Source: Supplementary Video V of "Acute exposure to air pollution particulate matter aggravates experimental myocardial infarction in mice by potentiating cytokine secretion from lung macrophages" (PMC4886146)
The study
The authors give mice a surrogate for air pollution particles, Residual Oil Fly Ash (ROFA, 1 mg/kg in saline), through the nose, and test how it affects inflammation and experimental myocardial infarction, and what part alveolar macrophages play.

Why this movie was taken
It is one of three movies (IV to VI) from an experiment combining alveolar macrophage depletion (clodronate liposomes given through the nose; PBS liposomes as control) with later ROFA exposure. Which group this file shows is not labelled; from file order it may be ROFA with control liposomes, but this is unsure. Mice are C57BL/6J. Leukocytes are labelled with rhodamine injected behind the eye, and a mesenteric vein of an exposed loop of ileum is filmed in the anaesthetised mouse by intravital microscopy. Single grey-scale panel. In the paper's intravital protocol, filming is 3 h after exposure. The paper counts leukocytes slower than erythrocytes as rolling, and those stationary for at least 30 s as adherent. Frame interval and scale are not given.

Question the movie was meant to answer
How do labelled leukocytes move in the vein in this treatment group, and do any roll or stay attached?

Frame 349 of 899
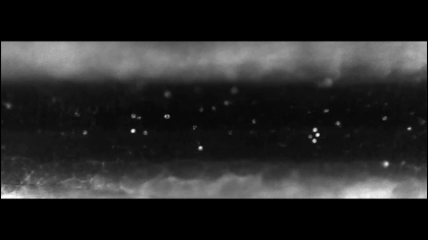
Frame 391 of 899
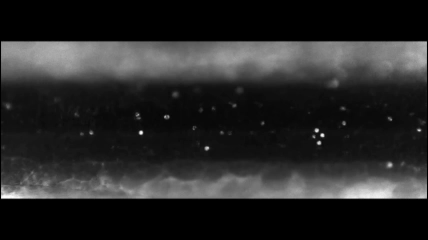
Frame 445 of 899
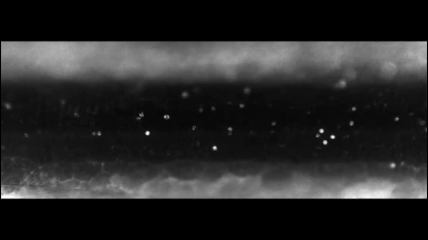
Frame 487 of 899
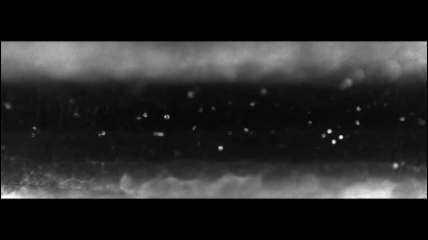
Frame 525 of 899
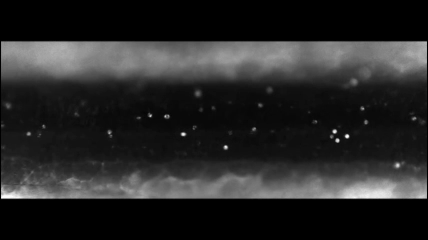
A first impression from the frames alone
Five rollers in three lanes slow at nearly the same level of the vein. Frames, approximate hand readings: the lower-lane bright roller roughly halves its speed near this level at about 308-349; the central-lane bright roller drops to about a third at about 564-577; two later central-lane cells and one upper-lane cell slow within about two or three diameters of the same level at about 794-853. Afterwards all five move at similar low speeds. The last slowdowns are not a fall in flow, because the central bright roller farther downstream does not slow then. This gives another reading of the slowing that the summary tentatively assigned to one cell switching state. Inference: a ligand-rich stretch of endothelium, chemokine-presenting cells, or lower shear where the vein widens. The doublet could brake its own lane, but the upper and lower lanes lie about three diameters away.

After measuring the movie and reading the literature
Rolling white cells slow in one vein stretch
In one gut vein of a mouse given pollution particles through the nose, six of seven white blood cells that could be measured before and inside one stretch of wall about 20 micrometres long clearly slowed there, in different lanes and at different times, and the cells that could be followed beyond it moved faster again.

Rolling leukocytes slow when they form more bonds with the wall or feel less pull from the flow. The reader saw five rollers slow near one level of a vein. Tracking confirms slowing at one place, with corrections.

Tests that went against it come first. One of seven measurable cells hardly slows (14.6 to 14.1 px/100 frames). A site chosen from the early half alone was elsewhere and failed in the late half. The whole-vein speed profile is only weakly repeatable (split-half r 0.18). The band was first located after looking.

For it: six of seven cells slow at x208-230 to 0.46-0.77 of their upstream speed, in lanes from y90 to y147 and at different times. Five of five cells followed beyond the band run faster, three of them back to about their former speed. When each cell is held out and the others choose the site, they always choose x212-216, and five of five held-out cells are slow there. Shuffling each cell's own speeds gives a family-wise p of 0.016, at most 0.04 for other bins. Place explains extra variance; time does not. Cells elsewhere keep their speed at the same times.

The reader placed the slowing at the stuck doublet (x193). Cells there are still fast; onset is at x198-221 and the slowest part is 3-7 diameters beyond it. Four of the reader's five cells were found.

The cause is untested. The vein is not visibly wider there, and spot size and brightness barely change, so low shear and strong tilt are less likely. Three slowing cells pass 3-4 diameters from any stuck cell, but three others pass within about two. A stickier or rougher stretch of endothelium, about 20 um long if the vein is 100 um wide, fits best; ligand, chemokine and surface shape cannot be separated.

Speed also depends on place in two of two other movies with enough rollers, after correcting for drift (p 0.013 and 0.007). One is ROFA, one TNF; saline movies have too few cells, so nothing ties this to ROFA.

In the parts read, the paper pools velocity and counts cells; it does not map speed along the vein. Place-dependent rolling around human lip sores is the nearest paper opened. What remains new is a single short band that slows successive cells in one straight vein: a new case of a known kind. Filming beads and rollers, then staining the same segment for P-selectin, E-selectin and ICAM-1, would decide the cause.

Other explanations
1) Lower shear by visible widening: 8%. Width at x210-250 is 94-101 px, against 103-112 at x270-410; depth unseen, lower edge blurred.
2) Wall bump, tilt, or hidden inflow: 15%. Peak brightness and spot size change little and tracks shift sideways by about 1-2 px, which argues against strong tilt or inflow; near-wall flow not measured, so it stays open.
3) Braking by stuck cells: 7%. Cells at y91, 92 and 147 pass 17-19 px from the nearest stuck cell and still slow; for y102, y132 and y134 a stuck cell lies 9-11 px away, so it cannot be excluded for those three.
4) Fall in flow or a cell switching state: not the main cause. Time p 0.18-0.26, different times, faster again beyond.
5) Chance in stop-and-go rolling: 10%. Seven cells, one vein, and the early-half test failed.
6) Video artefact: no drift; speed by compression-block phase 0.97-1.04.

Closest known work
Nearest: PMC10587353 (passages read): leukocytes in inflamed human lip vessels roll slowly with stop-and-go steps, slow rollers around a sore and arrest at its centre, explained by local adhesion molecules. Same: rolling speed depends on place. What is left as new: one 20 um band in a straight vein slowing successive cells in several lanes, with faster rolling beyond. PMC6008471 (passages): leukocytes adhere after venule expansions; here rolling not adhesion, and no visible expansion. PMC7548125 (passages): selectins cluster on cultured endothelium and the clusters support rolling; rolling velocity unchanged. PMC5154372 (passages): endothelial VWF is a mosaic; no rolling data in what was read. PMC11351379 (passages): E-selectin in a subset of lung microvessels in sepsis. From memory only, untested: older studies of uneven venular P-selectin/ICAM-1 and of rolling speed varying with surface shape and ligand density; these would likely predict this result.

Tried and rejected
Flow fall (time term; cells elsewhere); widening (wall edges); focus or tilt (brightness, spot size); compression blocks (x modulo 16); slowing at the doublet level itself (1.04). Choosing the site from the early half alone failed (x296, 1.56 in late cells). A second slow place at x344-356 (0.83, p 0.004 uncorrected) is not stable across bins. The low-threshold first tracking joined static noise to rollers and was replaced. One script failed at the image edge and was rerun. A low-threshold track at y102 in a check (band 3.5) stuck to a static spot after the cell was lost; the higher-threshold value 17.0 is used. Searches: checks.

